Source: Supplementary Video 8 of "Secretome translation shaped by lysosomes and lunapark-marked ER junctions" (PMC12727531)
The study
The authors use live imaging of cultured human cells to ask where on the ER messenger RNAs for secreted and membrane proteins are translated, and whether lysosomes and the ER membrane protein lunapark (LNPK) matter for this.

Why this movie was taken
It is the control for an optogenetic test of ER-lysosome contact; a companion movie shows cells lacking LNPK. These are U-2 OS cells with normal LNPK. Magenta is iLID-Halo-LAMP1, marking lysosomes; green is sspB-mCherry-Sec61β, marking the ER. iLID and sspB are designed to bind each other under blue light. Exposure to 488 nm light in the region of interest was performed at t = 0 s. Single merged panel, 100 frames; the printed clock runs from 0 to 211 s, about 2 s per frame. Scale bar 1 µm. The microscope used for this movie is not clearly stated.

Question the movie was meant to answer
Does the arrangement of the ER marker relative to the lysosomes change during blue-light exposure in control cells, and if so, how and how fast?

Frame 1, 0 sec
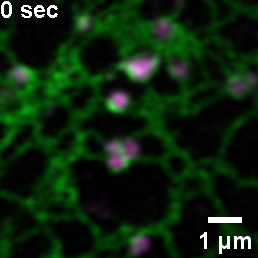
The endoplasmic reticulum (ER) of this U-2 OS cell forms one continuous membrane system. Sec61β traces thin tubules that meet at junctions and enclose unlabelled cytoplasm and organelles, alongside denser areas that are probably small sheets or tightly packed tubules. LAMP1 marks lysosomes about half a micrometre across, single or clustered, sitting in or beside this network. In other work, ER and lysosomes touch through tethering proteins, exchange lipids and calcium, and influence each other's movement, while LNPK localises to and stabilises three-way tubule junctions.

The experiment adds a switchable tether. Blue light opens iLID on the lysosome surface so that it binds sspB on the ER, normally within seconds. Because Sec61β can diffuse along ER membrane, it could accumulate at contacts, and the ER itself could also be drawn around lysosomes. This cell has LNPK, so it gives the normal response.

At the start of illumination the network is open and reticular, yet several lysosomes already carry Sec61β: a bright crescent cups one side of a central lysosome, and ER signal lies between three clustered ones. These may be natural contacts, weak dark-state binding or very early light-induced capture; without an earlier frame they cannot be separated. Other lysosomes show little enrichment, leaving room for recruitment.

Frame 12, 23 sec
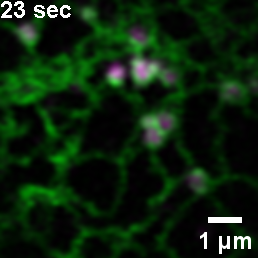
Sec61β is building up on lysosomes, as expected if light-opened iLID is capturing sspB on nearby ER. The rise is gradual and uneven: relative to bright ER, signal over the three-lysosome cluster climbs by about a quarter by 17–23 s, roughly half of it within 10 s, while the large lysosome, already bright, gains only about 10%. A lysosome beside a tubule junction has a partial ring. The single bright lysosome keeps a one-sided cap that weakens at 4–8 s and is strongest at 19–23 s, so its contact is still local and changing.

Lysosomes remain mobile: after 4 s the single one reverses course and travels about 1.4 µm toward the large one, and the cluster shifts as a unit, both with Sec61β attached. Such movement probably reflects microtubule motors, with ER carried along or contacts re-forming en route.

The ER between them stays connected but rearranges. An opening below the cluster, almost 2 µm clear until 10 s, is crossed by tubules from 12 s and divided into polygons of about 1.3 µm. Here the network fills in rather than withdraws; ordinary tubule growth and sliding, or a small focus change, could explain it.

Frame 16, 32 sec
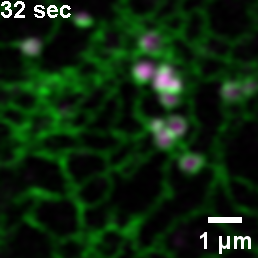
Sec61β now spreads around lysosomes more than it accumulates: the amount over the trio and the large lysosome hardly changes from 23 to 32 s, while some one-sided contacts become wraps. The lysosome by the tubule junction shows this best: its partial ring is nearly closed by 32 s. The three clustered lysosomes have separate rims, and a bright Sec61β band lies between the large lysosome and its smaller neighbour from 29 s. The single lysosome's cap spreads but stays thicker on one side. New iLID–sspB bonds could extend along each surface as fluid ER membrane flows around it, so redistribution and slow capture may both contribute.

The central lysosomes form a chain. The large lysosome and the single one run about 0.8 µm in the same direction, mostly at 25–29 s, bringing the large one toward the trio, while the junction lysosome travels about half a micrometre toward the cluster, keeping its coat. Motors probably drive this, though shared ER membrane could help pull them together.

The ER elsewhere stays reticular. More tubules cross the formerly open space beside the cluster, arguing against lasting withdrawal there, though a focus change may contribute.

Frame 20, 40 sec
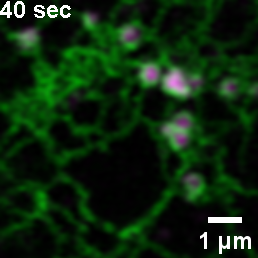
Sec61β spreads further around individual lysosomes, consistent with tethers extending along the lysosome surface. The single lysosome, long capped on one side, gains a rim around its circumference between 34 and 40 s, and the lysosome above it acquires a clearer rim while moving about 0.6 µm away. The trio and the junction lysosome keep their coats as they move, so contact survives transport. A faint LAMP1 object within the dense ER gains no comparable coat; low iLID-Halo-LAMP1 could explain this.

The surrounding ER changes faster. From 34 s, tubules beside the trio disappear from view and a rounded gap opens, about 2.2 µm clear by 38–40 s, still bordered by connected tubules, while ER on the far side of the network from the trio becomes denser and more sheet-like. My earlier argument against withdrawal here is therefore weakened. Still, a similar opening lay in this place until 10 s, before the coats had grown, so the gap need not come from lysosomal capture. Tubule sliding and ring closure, an unlabelled organelle moving in, or a focus change could produce it.

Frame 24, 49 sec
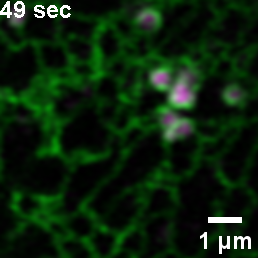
Sec61β stays concentrated around the lysosomes while the rest of the ER keeps remodelling, so the iLID–sspB contacts now look steadier than the surrounding tubules. The single lysosome, and the one above it that moves roughly another 0.7 µm away, both keep nearly complete rims. The large lysosome's coat is again thickest on the side facing the trio. These two draw together, mainly because the large lysosome advances almost half a micrometre toward the trio, which turns nearly in place with Sec61β still bright between its members. Motors, shared ER membrane or both could drive this approach. One coated lysosome beyond the trio is gone by 42 s, probably through fast transport or leaving focus.

The ER gap, about 2 µm clear, persists through 44 s, but tubules cross it by 47 s and divide it into smaller polygons by 49 s. Meanwhile, the denser ER opens into more tubular meshwork. This is the second time this space has opened or stood open and then been refilled while the coats remained, which argues against lasting withdrawal into lysosomal coats and favours tubule sliding and reconnection, or a focus change. The faint LAMP1 object still lacks a clear coat.

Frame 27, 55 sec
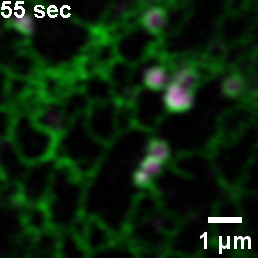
Lysosomes are now carrying their Sec61β coats as they travel, which suggests that the tethers hold during transport. The trio, which the large lysosome had approached, moves about 1.2 µm away from it in two bursts of roughly 0.3 µm/s with a near-pause at 51–53 s. This stop-and-go travel is probably motor-driven. The trio stretches into a chain but stays together, with Sec61β around and between its members, and tubules lie at its leading end. Its departure shows that any ER shared with the large lysosome did not lock them together.

The large lysosome keeps a thick Sec61β crescent on the side the trio left, so that enrichment belongs to its own contact rather than to overlap with the trio's coat. The single lysosome also stays rimmed.

ER tubules in the former gap keep re-forming polygons, while new sparse areas open beside the trio. The faint LAMP1 object shifts through dense ER still without a clear coat, so ER proximity alone does not explain the rims.

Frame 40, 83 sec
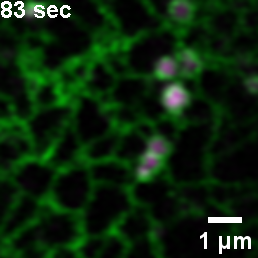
Sec61β recruitment has levelled off: its amount on the trio, the large lysosome and the single one, relative to the ER, has changed little since about 40 s, so contacts are mainly maintained rather than newly formed. Redistribution continues. The large lysosome's one-sided crescent becomes a more even coat by about 64–66 s without gaining signal overall. At 64–68 s that coat draws to a point on one side, probably where an ER tubule joins it, suggesting that the captured membrane remains part of the network.

Lysosomes still change neighbours. The large lysosome's smaller companion leaves by 62 s and settles beside the single lysosome, each keeping its own Sec61β rim. The trio stops its outward run and pivots nearly in place. Another coated lysosome appears at the field's edge by 66 s, runs roughly 1.2 µm inward at 74–79 s, backs up about 0.7 µm by 81 s and is out of view by 83 s; motors of opposite polarity would give such reversals. The faint LAMP1 object cannot be followed reliably after 59 s.

Tubules refill the sparse areas beside the trio and polygons keep reshaping. Tethering therefore enriches Sec61β locally without visibly collapsing the wider ER.

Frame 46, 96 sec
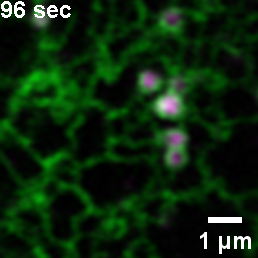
Lysosomes keep moving with Sec61β wrapped around them, so the interval adds transport and remodelling rather than a new round of recruitment. The single lysosome darts roughly 0.9 µm from its companion between 87 and 89 s, then comes more than halfway back by 92 s with its rim intact, as expected from motors of opposite polarity, or ER tension, competing to pull it. The trio shows only two clear members from about 87 s; the third may be hidden behind a partner or out of focus, and fusion cannot be shown. The remaining pair drifts slowly, then between 94 and 96 s swings upright and jumps about 0.7 µm toward the large lysosome, keeping both rims.

The large lysosome's coat is somewhat less even again by 96 s than at 66 s, now thicker on a different side from the earlier crescent, so its membrane is not settled.

ER polygons keep reshaping: a roughly 2 µm opening forms beside the pair, while tubules still reach toward it and a dense patch persists farther away. The network stays connected, with no sign of collapse onto lysosomes.

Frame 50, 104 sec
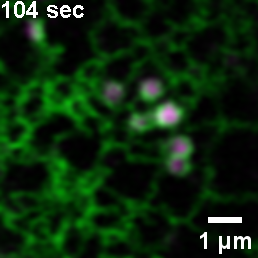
Lysosomes keep moving long distances while still associated with Sec61β, so tethering does not anchor them in place. The lysosome lying beyond the single one travels about 2.8 µm in 8 s, speeding up to roughly 0.5 µm/s at 100–102 s before slowing beside the dense ER. This sustained, directed run is probably motor-driven. Its rim stays with it but looks fainter by 104 s, from partial loss of contact, fewer tethers or a slight focus change.

The small dim lysosome next to the large one slides along its edge by 102 s. It then probably jumps to the other side by 104 s, where a short Sec61β bridge links the two; shared ER may hold them loosely together. The large lysosome's coat, pointed at 100 s, becomes rounder, so its membrane is still rearranging. The pair merely drifts.

The dense ER patch opens into small polygons by 104 s while another dense area forms farther from the lysosomes, which fits ongoing remodelling better than net withdrawal into coats, though focus may contribute.

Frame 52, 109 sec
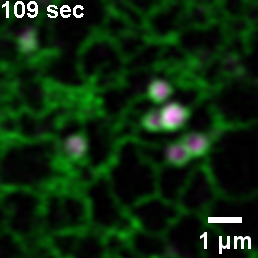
Sec61β-coated lysosomes are still being transported and regrouped, with no new wave of recruitment. The lysosome that had slowed beside the dense ER resumes its run: it probably jumps about 2.2 µm by 107 s, near 1 µm/s, into the edge of another dense ER area, then backs up about 0.4 µm by 109 s. Motor-driven transport is the likely cause. Its Sec61β rim is clear again at 107 s, so the fading at 104 s was not lasting loss of contact.

The small dim lysosome closes onto the large one, mostly by 107 s, and the Sec61β bridge becomes shared membrane signal where they abut. Shortening of linked ER could draw them together, but motors could as well. The pair pivots from upright to oblique, again mostly by 107 s, keeping both rims.

The patch that had opened into polygons becomes dense again by 109 s, while large polygons form beneath the pair, consistent with reversible ER remodelling, or with focus shifts.

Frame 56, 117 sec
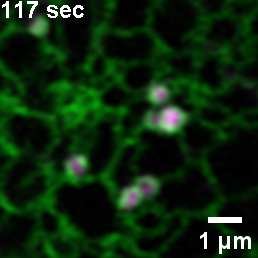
Lysosomes keep switching between rest and fast runs while holding their Sec61β coats, so the tethers appear to withstand abrupt transport. The pair barely moves until 113 s, pivots upright by 115 s, then jumps about 1.5 µm away from the large lysosome by 117 s, near 0.75 µm/s. Both members stay rimmed and together, probably under motor force. Their pivot before departure may mark a change of track or motor engagement. A faint tubule reaches the trailing member at 117 s, but whether it was drawn out or already lay there is unclear.

The runner reverses again: it probably jumps about 1 µm by 111 s, then turns back and covers roughly 1.4 µm by 117 s. Its coat stays present but ends thicker on one side. Recruitment may be resuming slightly: Sec61β on the followed lysosomes edges up by a few per cent relative to the ER, although LAMP1 on the large and single ones does not brighten. It also brightens briefly between the large lysosome and its small partner at 115 s, suggesting that coat membrane keeps redistributing.

ER polygons merge and divide around these paths, and a wide opening remains where the pair left. The network stays connected, again showing no collapse onto lysosomes.

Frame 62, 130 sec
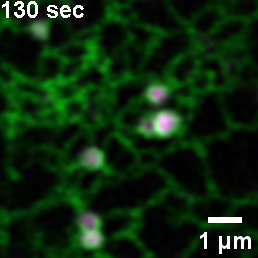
Sec61β rises again on several lysosomes, so the earlier levelling-off was not final. Relative to the ER it grows by about a fifth on the pair and the runner and by nearly a tenth on the large lysosome, while the single one changes little. LAMP1 also brightens on the pair and the large one, so a focus change may contribute, but not on the runner. More tether formation or local ER membrane gathering would fit.

The pair finishes its run and parks with its coats intact. It covers about 1.6 µm by 119 s, near 0.75 µm/s, slows to roughly 0.4 µm by 121 s, then turns upright and only jitters. Such an abrupt stop probably reflects motor detachment, opposing motors or crowding at the ER-rich gap edge. The upper member has a LAMP1-rich side with little Sec61β at 124–128 s, so its wrapping is uneven.

The faint tubule at the pair's trailing end at 117 s apparently stays behind, joined to the network, which favours ER already lying there. The runner makes short reversals of a few tenths of a micrometre, and the large lysosome and its small partner stay together.

The dense ER loosens into meshwork, while the opening left by the pair is edged by long tubules until 126 s, then crossed by new polygons by 130 s.

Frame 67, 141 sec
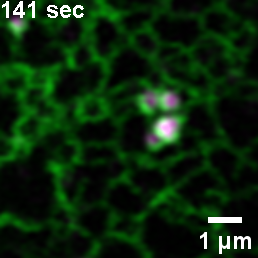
Lysosomes gather around the large lysosome while the pair leaves, so their Sec61β-labelled coats allow both clustering and departure. The runner, which lay between the pair and the large lysosome, travels about 2.3 µm net. It covers roughly 1 µm by 132 s, stalls until 134 s, then advances in growing steps, reaching about 0.7 µm at 139–141 s, and ends beside the single lysosome, which sits above the large one. This pattern fits motor-driven travel with pauses; ER tension could contribute. Sec61β stays around both, unevenly at 141 s. The small partner slides round the large lysosome's edge with Sec61β cupping its outer side. Sec61β over the large lysosome and this overlapping partner rises by roughly another tenth, though LAMP1 there does not.

My description of the pair as "parked" held only briefly: it swings oblique by 132 s, jumps about 0.9 µm back toward the large lysosome by 134 s, reverses by 136 s and is out of view by 141 s, so its tether state can no longer be followed.

The dense ER loosens into clearer polygons, and tubules subdivide the region the lysosomes vacated. This again favours reversible remodelling over collapse, though focus may contribute.

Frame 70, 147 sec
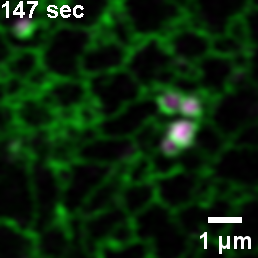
The four lysosomes that had gathered now move as a loose group, each keeping its Sec61β association. The upper two, the runner and the single lysosome, shift about 0.6 µm over 6 s: they creep at first, while the large lysosome and its small partner mostly wait, and then all four step 0.3–0.4 µm the same way between 145 and 147 s. Neither a faint LAMP1 object farther out nor the surrounding tubules shift by a comparable amount, so field drift is an unlikely cause. A shared step of this kind could come from ER membrane linking their coats, from motors pulling one member and dragging the rest, or from motors acting on each along parallel tracks.

The tethered membrane keeps redistributing. The single lysosome has Sec61β mainly toward the runner at 141–143 s and a more even ring by 145 s; the runner keeps a one-sided crescent.

The ER beyond changes faster: a small ring of tubules merges into denser meshwork by 143 s, and larger polygons open by 147 s. Long tubules still reach the group, so clustering has not visibly cleared the surrounding network, although focus may affect apparent density.

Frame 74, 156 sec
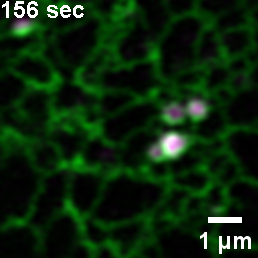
Recruitment is no longer rising: Sec61β on the runner and the single lysosome eases by roughly a tenth from 147 to 156 s, with LAMP1 a little dimmer too, while the large lysosome keeps its level. The tethered lysosomes keep reshaping their contacts. The loose group begins to spread: the upper two move apart by 149 s, leaving about 0.8 µm between their centres, then come partly back together by 156 s. Their separation reveals a distinct Sec61β rim on each, so the coats are not simply one shared sheet. The runner's crescent, which I said persisted, evens into a ring by 149–151 s and is thicker on one side again by 154–156 s, as fluid ER membrane or shifting tethers would allow.

The large lysosome and its small partner pivot and move about 0.4 µm, mostly after 149 s, still joined by Sec61β signal. Motors probably contribute. A faint, uncoated LAMP1 object nearby moves roughly 0.6 µm in a similar direction, but another on the other side of the group stays put, so any cytoplasmic flow would have to be very local.

ER tubules cross beneath the group at 151 s, then rearrange around a nearly 2 µm opening by 156 s. The network remains connected, and its remodelling is still faster than any change in the coats.

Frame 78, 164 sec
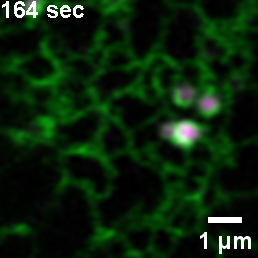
The four grouped lysosomes now mostly travel together with their Sec61β still attached, so this is transport of established contacts, not new recruitment. Until 160 s they mainly jostle: the runner steps away from the single lysosome, widening their spacing to almost 0.9 µm by 158 s, each with its own rim. From 160 to 164 s all four shift in broadly the same direction by 0.4–0.6 µm. The ER around them moves much less, and a faint LAMP1 object beyond the group stays where it was, so bulk cytoplasmic flow is unlikely. Membrane shared between their coats, or motors on parallel tracks, would better explain a joint shift.

Sec61β remains uneven. By 164 s it lies mostly on the trailing side of the large lysosome and the runner, and the small partner's outer cup thins. Drag on the linked ER could cause this. A delay between recording the two markers is a poor explanation, because fast steps so far have not regularly displaced Sec61β backward.

ER tubules divide the opening beneath the group by 160–162 s, then sparse areas reopen, while meshwork thickens elsewhere. The network remains reticular and connected.

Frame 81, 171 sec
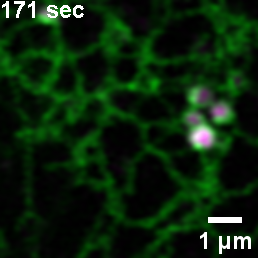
Tethered lysosomes can swivel around one another without losing Sec61β, so their contacts seem to behave as a fluid coat rather than a rigid attachment. The small partner hardly moves until 166 s, then pivots about 0.6 µm around the large lysosome by 169 s, ending between it and the upper pair. Its own rim is clear at 171 s, with Sec61β still where the two abut. Between 169 and 171 s all four shift a few tenths of a micrometre together, probably through motors or shared ER.

The faint LAMP1 object beyond the group again barely moves during this shift, further weakening the case for bulk flow; thin ER signal now surrounds it, though a weak coat and chance overlap look alike. The large lysosome and the runner carry Sec61β mainly behind them, but the single lysosome carries it ahead, so drag alone does not explain the asymmetry either: each coat is probably thickest where ER happens to connect.

ER tubules rearrange into larger polygons, while the dense area beneath the group narrows but stays connected.

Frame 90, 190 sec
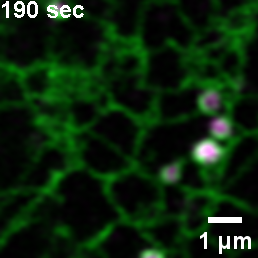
A small lysosome now breaks away from the large one and keeps its Sec61β coat, so light-induced coats survive separation as well as grouping. The small partner stays put until 175 s, then probably jumps about 1.7 µm by 177 s and another 1.4 µm by 179 s, near 0.7–0.8 µm/s, as in motor transport. Sec61β lies mostly on its trailing side at 177 s, with thin tubules stretching back toward the large lysosome. These could be ER drawn out behind it or tubules it follows.

Already at 181 s a similar dim lysosome lies beside the large one, joined to it by Sec61β signal, and by 184 s the two abut. If the same one came back, it covered about 2.5 µm in 2 s, near 1.2 µm/s, by motor reversal or recoil of stretched ER. Similar LAMP1 brightness favours this, but another coated lysosome that appears at the field's edge by 184 s leaves identity uncertain. The small one departs again at 188–190 s, moving about 1.1 µm with a short Sec61β projection pointing back. The runner, the single lysosome and the large one mostly wait, then shift into a chain.

A dense ER patch thickens far from the lysosomes while polygons reshape nearby, so remodelling remains broader than tethering.

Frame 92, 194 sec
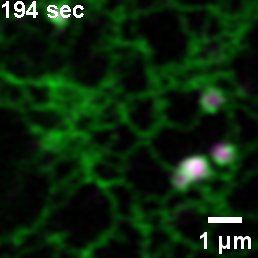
Tethered lysosomes pull apart in one place and regroup in another, keeping their Sec61β coats. The small lysosome that had just broken away and the large one converge from opposite sides, closing from about 1.25 to below 0.8 µm by 192 s and to about 0.6 µm by 194 s, where Sec61β joins them. Because the small one trailed a Sec61β projection toward the large one at 190 s, shortening of linked ER is a plausible cause, though opposing motor runs could look the same.

The single lysosome moves about 0.8 µm, mostly by 192 s, keeping nearly constant spacing from the large lysosome, so the two may be coupled. The runner stays put with a near-complete rim, showing that group membership does not bind its members. A tubule reaching it, fairly straight until 192 s, curves by 194 s, probably from lost tension or network rearrangement.

Elsewhere ER polygons merge and redivide, but the network stays connected.

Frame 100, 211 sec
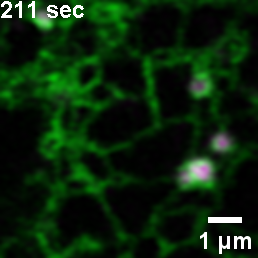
By the end of the movie, the lysosomes hold established Sec61β coats while the ER around them keeps remodelling. The large lysosome and its small partner stay joined and shift only about 0.2 µm net. The runner keeps a near-complete rim as it moves roughly 0.5 µm, mostly at 205–209 s. The single lysosome's one-sided coat evens toward a ring by about 203–205 s, before a small shift at 209–211 s, so its asymmetry was reversible.

The dense ER away from them stays compact until 203 s, opens around a small tubule ring by 205 s, and becomes larger polygons by 211 s. Long tubules border 2 µm openings, consistent with sliding and reconnection, though focus may contribute. A faint LAMP1 object within it still lacks a clear coat.

Overall, Sec61β on lysosomes in this LNPK-containing cell rose mainly in the first 20–45 s, stayed level to about 100 s, rose again between about 110 and 145 s, and persisted to 211 s without visible ER collapse. The second rise was only partly kept: the large lysosome stayed about a quarter above its starting level, while the single one ended close to where it began. Without a pre-light frame, baseline contact remains unknown.

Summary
The ER is a continuous, fluid membrane network, and lysosomes travel through it. In this LNPK-containing cell, blue light should open iLID on lysosomes so that it binds sspB on Sec61β, turning passing contacts into tethers. At 0 s several lysosomes already had Sec61β caps or shared signal. Over the first 20–45 s the marker rose on most followed lysosomes: on the trio by about a quarter relative to bright ER by 17–23 s, and on the already bright large lysosome by about a tenth. Caps spread into rims at 32–43 s, and the large lysosome's crescent evened out by about 66 s. Amounts then stayed level to about 100 s and rose again at 110–145 s, only partly explained by lysosomes also looking brighter, before easing on the smaller ones.

Lysosomes still ran, paused, reversed, paired and separated with Sec61β attached, probably driven by motors: the pair ran near 0.75 µm/s at 115–119 s. Meanwhile ER tubules slid. An opening beside the trio, about 2 µm clear, was divided at 12–19 s, reopened at 34–44 s and was crossed again by 47 s. At 211 s the network was still reticular and connected, with no collapse onto lysosomes.

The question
Partly answered. Sec61β does rearrange during illumination, from partial caps (0 s) to fuller rims (32, 40 and 55 s), over tens of seconds and unevenly between lysosomes, with a later second rise. The rims persist at 117, 156 and 211 s, while the wider ER stays reticular. This fits light-induced tethering. It does not prove it, because there is no pre-light frame, dark control or non-binding control. Focus changes limit the timing. In the companion movie of cells lacking LNPK, Sec61β over lysosomes also rises, by about a quarter in the first 90 s, but stays below the bright ER and clear rims are not seen; that ER is denser and sheet-rich and its lysosomes look smaller. One movie each, with unknown display scaling, cannot establish LNPK's role, and Sec61β reports neither mRNA nor translation.

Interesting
1. Coats redistribute reversibly: the single lysosome's cap became an even rim by 43 s, and a later asymmetry evened by about 205 s. Captured ER may stay fluid and exchange with the network. Moderately sure; Sec61β did not consistently lag behind moving lysosomes, so a recording delay is unlikely to create these shapes. Test: bleach Sec61β on one rim and measure recovery.

2. Light-induced coats did not stop transport. In other U-2 OS cells, the natural ER tether SNX19 makes lysosomes less motile [PMC8316374]. Here the ER may be carried along, and might also pull: projections pointed back toward the large lysosome at 177 and 190 s, and the two met again by 194 s. Low confidence for recoil, since identity is uncertain and motors could do the same. Test: compare speeds before and after light, cut the linking tubule, and block kinesin or dynein.

3. Faint LAMP1 objects largely lacked clear coats even within dense ER (40–59 s, 211 s). They may carry too little iLID, be a different compartment or lie out of focus. The observation is fairly secure, the cause uncertain. Test: relate rim intensity to Halo signal in volume data, with early- and late-endosome markers.

